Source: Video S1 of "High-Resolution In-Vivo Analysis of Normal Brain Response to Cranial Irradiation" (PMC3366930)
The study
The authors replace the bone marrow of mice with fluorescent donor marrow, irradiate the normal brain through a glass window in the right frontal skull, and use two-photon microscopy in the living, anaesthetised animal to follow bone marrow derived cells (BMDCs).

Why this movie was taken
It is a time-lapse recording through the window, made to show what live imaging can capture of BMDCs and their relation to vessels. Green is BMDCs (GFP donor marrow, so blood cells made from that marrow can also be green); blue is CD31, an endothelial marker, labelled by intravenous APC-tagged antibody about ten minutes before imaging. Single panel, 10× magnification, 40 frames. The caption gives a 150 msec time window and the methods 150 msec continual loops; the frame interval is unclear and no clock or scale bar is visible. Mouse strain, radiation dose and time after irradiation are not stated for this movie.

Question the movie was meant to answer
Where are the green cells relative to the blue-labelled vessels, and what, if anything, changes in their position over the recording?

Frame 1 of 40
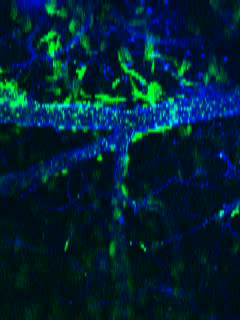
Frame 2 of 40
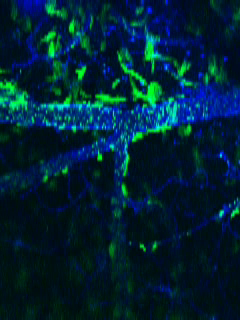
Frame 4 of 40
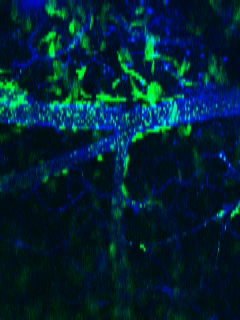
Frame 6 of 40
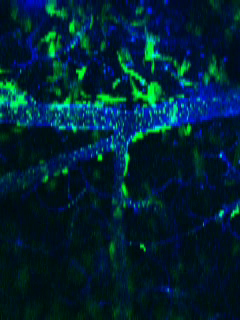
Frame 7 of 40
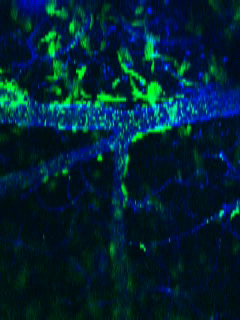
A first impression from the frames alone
A wall-lining cell gradually draws in one end and forms a hump while its neighbours stay still. Seen in frames: in frames 1-8 this cell is a long, low bar. Its end facing the large rounded cell stays at the same place throughout. The opposite end steps inward through about frames 12, 22 and 30. By frames 34-40 the cell is clearly shorter, by roughly a quarter by eye, and has a thicker, pointed hump on its tissue-facing side. The change looks cumulative rather than flickering, and the Y-shaped cell and small curved cell nearby keep their places. This contradicts my notes, which said the wall-lining cells hold their outlines. Inference: the cell may be retracting a trailing or exploratory process and rounding up, as a motile perivascular or meningeal macrophage or a crawling leukocyte could. Established knowledge: such large shape changes in lodged macrophages normally take minutes, so a real change would sit badly with a movie of about 6 seconds. Either the true frame interval is much longer than 150 msec (for example, short loops or averages sampled over time), or the cell is an unusually fast leukocyte, or slow drift in depth is involved. The cell could therefore act as an internal clock for a movie whose interval is unclear.

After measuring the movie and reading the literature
A vessel-hugging cell slowly pulls in one end
In one film of irradiated mouse brain, one marrow-derived cell lying along a vessel steadily withdraws one end by about 18 µm while its other end stays put, probably ordinary cell movement in a film that lasts longer than the six seconds its caption implies.

One green cell lying along the crowded side of the main vessel draws in one end, as the first reader saw. The end facing away from the large rounded cell retreats almost linearly by 7.7 px over 40 frames (r2 0.97); the opposite end moves 0.7 px. The cell shortens by 24%. Fig S3A shows the same field with a scale bar, giving a retreat of about 18 µm. In a census of 46 lodged objects this is the only one with a large paired loss and gain; its 74-px patch is twice the largest expected from shuffled time blocks. So the count is one cell in one movie.

Two details need narrowing. The hump does not form; a bump present by frames 4-10 is carried along. And the field is not perfectly still: the rounded and small Y cells lose some signal, and weak slow patches exceed chance. Part of this fits a small depth drift. I earlier counted two further creeping cells; the depth test does not support them, and I withdraw that.

Depth is the serious rival. Video S2 is a stack of the same field, and there the outline changes from long to short and humped across about six slices, just what the first reader said would refute the finding. But in S1 only the withdrawing half shifts, by five slices; the other half does not shift, and the rounded cell and wall strip shift the other way. The whole field moves by about one slice or less, in the wrong direction. Some neighbours are weak controls and the ruler misses one-slice shifts, so only large drift is excluded. That is enough here.

What is seen is a local outline change at one end. In-plane retraction, one end lifting, or a second cell beneath it cannot be told apart in a single plane. Identity is inferred: many recruited cells in this paper are perivascular and IBA1+ (Figs 5G, S1B), but this cell is unstained. At 150 ms per frame the end would move at about 180 µm/min; published monocyte crawling is 9-36 µm/min. Frames about a second or more apart are therefore likely, though unconfirmed. No link to irradiation can be tested.

The paper shows the cell and says the movie tracks movement, but I found no report of a shape change. Process extension and retraction by GFP cells at the mouse brain surface over minutes is published (PMC3567047). This is a real but ordinary event, useful mainly as a warning about the stated time base.

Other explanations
1. Global depth drift. FOR: in S2 the same outline series appears going from slice 27 to 20 (left edge 95.0 to 101.3, hump brightness up to 57), the refuting condition the first reader named. A real small depth change exists in S1, and widespread weak patches fit it. AGAINST: it is about 0.5-1 slice in the opposite direction, whereas about 5 slices are needed. The ruler recovers imposed 4- and 6-slice shifts as 4.0 and 5.4 but missed a one-slice shift (0.04), so it excludes only large shifts. Probability 0.03.

2. Only the left lobe moved in depth. FOR: the halves match different slices. AGAINST: the right half does not move; it would still be local cell movement. Not excluded, 0.15, overlapping the best explanation.

3. A second cell crawling beneath the bar. FOR: the left lobe looks almost separate in S2 slices 25-28. AGAINST: one continuous body in S1 at this resolution. Not excluded, 0.2, as the form of the movement.

4. Bleaching, threshold or compression. AGAINST: three thresholds agree, mean green is flat, and the patch is twice the shuffled maximum. 0.02.

5. True 150 ms interval with a very fast contraction. FOR: it is what the caption and Methods suggest. AGAINST: five times the fastest crawling speed in a check. Flow could not test it. 0.05.

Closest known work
NEAREST: PMC3567047 (opened, passages). Two-photon imaging through a cranial window: non-neuronal GFP+ cells show 'fast remodeling of their shape (in a time scale of minutes), with continuous extensions and retractions of their processes'. Same phenomenon; in its sections such cells are often next to meningeal vessels. Differs: thy1-GFP cells identified as dendritic cells, no marrow chimera or irradiation, and the most dynamic cells lie in cortex. What is left as new is only the setting: one marrow-derived cell on a vessel in an irradiated brain.

PMC5742122 (opened, passages): monocyte patrolling speeds. Gives the speed bound; differs, cells inside the lumen.

PMC7753044 (opened, passages): neutrophils crawling in the perivascular region of inflamed mouse brain. Same place and kind of motility; differs in cell and stimulus.

PMC13171100 (opened, passages): rod-shaped perivascular meningeal macrophages, calcium imaging. Shape matches; retraction not covered in passages read.

PMC5946803 (opening of abstract only): migratory macrophages become sessile perivascular ones in tumours.

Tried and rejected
Global drift and focus as the cause: rejected for large shifts only.
Bleaching and threshold: rejected.
'Hump forms': rejected; a pre-existing bump travels with the end.
'Several cells creep': withdrawn from my first version after the depth test failed to support the two extra cells.
Loss of GFP: bar brightness falls 16% (34.9 to 29.2) but the core is saturated, so no conservation claim.
Frame interval from blood flow: trunk (best 0.034), branch (peak at zero shift, 0.112) and capillary (0.14) gave no usable signal and had no positive control; this null says nothing about the interval.
Rigid alignment of S1 to S2 failed, since S2 is about 1.6x larger; replaced by an affine fit (r 0.94).

